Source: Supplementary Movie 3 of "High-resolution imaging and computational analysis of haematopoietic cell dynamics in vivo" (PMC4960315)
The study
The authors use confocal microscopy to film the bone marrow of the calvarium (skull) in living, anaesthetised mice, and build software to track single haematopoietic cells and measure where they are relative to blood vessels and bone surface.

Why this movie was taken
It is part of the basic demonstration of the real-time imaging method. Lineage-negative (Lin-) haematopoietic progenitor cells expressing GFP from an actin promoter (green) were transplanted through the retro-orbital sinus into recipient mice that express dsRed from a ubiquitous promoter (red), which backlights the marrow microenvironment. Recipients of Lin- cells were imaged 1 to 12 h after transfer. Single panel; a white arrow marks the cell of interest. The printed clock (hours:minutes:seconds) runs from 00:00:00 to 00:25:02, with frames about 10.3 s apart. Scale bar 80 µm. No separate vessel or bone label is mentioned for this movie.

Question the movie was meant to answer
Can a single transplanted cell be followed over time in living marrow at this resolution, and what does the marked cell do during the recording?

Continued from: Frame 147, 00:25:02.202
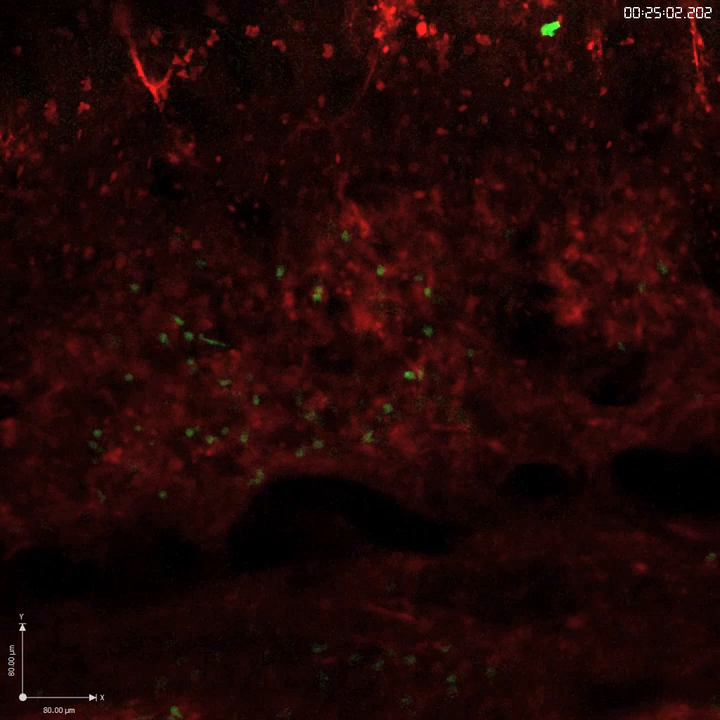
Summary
Transplanted Lin- progenitors home from blood into marrow, where adhesion (in other work, VLA-4/VCAM-1) and CXCL12-guided, actin-driven crawling help decide whether each cell stays or explores. These molecules were not labelled here. The arrowed progenitor stayed round and anchored from 00:00, lengthened from about 6:00, formed a waist near 7:05 and became two equal GFP-positive lobes by 7:45. They stayed paired, about 8 µm apart, until about 19 minutes. Then they parted: one daughter kept the mother's site while the other moved obliquely away, to about 13 µm by 24:00 and 14-15 µm at the end, fading as it went. Division is very probable.

Its neighbour crawled in bursts and pauses, approaching and later leaving. Around an elongated, anchored donor cell, three others arrived, two at 6-10 µm/min and one along a small dark space. They packed together by 20:30 and came apart from about 21:25. Meanwhile a large GFP-positive cell migrated among motile host leukocytes near the bright strands. Fixed host landmarks stayed put, so these movements belong to individual cells. Anchored, dividing and crawling donor cells therefore coexisted in the same marrow.

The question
Yes, with one limit. A single transplanted cell can be followed for the full 25 minutes at roughly 10 s intervals, well enough to see it very probably divide and to follow both daughters: one body at 00:00, two lobes at 8:06, still two at 15:22, unequal and tilting at 20:32, clearly apart at 24:00. Total GFP stays within about 10% as the waist forms, and each lobe is smaller than the mother, which argues against a second cell joining. A neighbouring donor profile that also became two-lobed gained more than a third in GFP, as an added cell or protrusion would. The limit is depth: the departing daughter fades, so its later fate is unknown. Without DNA or membrane labels, division is inferred from shape and order of events. The faint cell roughly 18 µm from the staying daughter at 25:02 arrived separately and is not a daughter.

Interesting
1. Donor cells gather around the elongated cell, then disperse (15:22, 20:32, 25:02). One newcomer appears to crawl along it from tip to tip. They may share a vessel-wall path or a local chemokine source. The gathering is fairly certain, its cause is not. Label vessels, block CXCR4, and compare tracks with randomised paths.

2. The large GFP-positive cell is about twice as wide as typical donor cells. It travels some 70 µm between 8:06 and 20:32, at an average near 6 µm/min, then slows beside the strands while changing shape. It could be a maturing myeloid cell or a mature cell carried over in the graft. Movement is certain, identity is a guess. Test with CD11b, Ly6G and F4/80 labelling and a purer graft. Its brightening is probably entry into focus.

3. The two daughters behave differently: after about twelve minutes side by side, one stays where the mother was and the other leaves. Anchorage may persist through mitosis and pass to one daughter, or the difference may be chance. The separation is clear, its meaning is a guess from one cell. Test with H2B-GFP donors, z-stacks and longer filming of many divisions, with and without VLA-4 blockade.

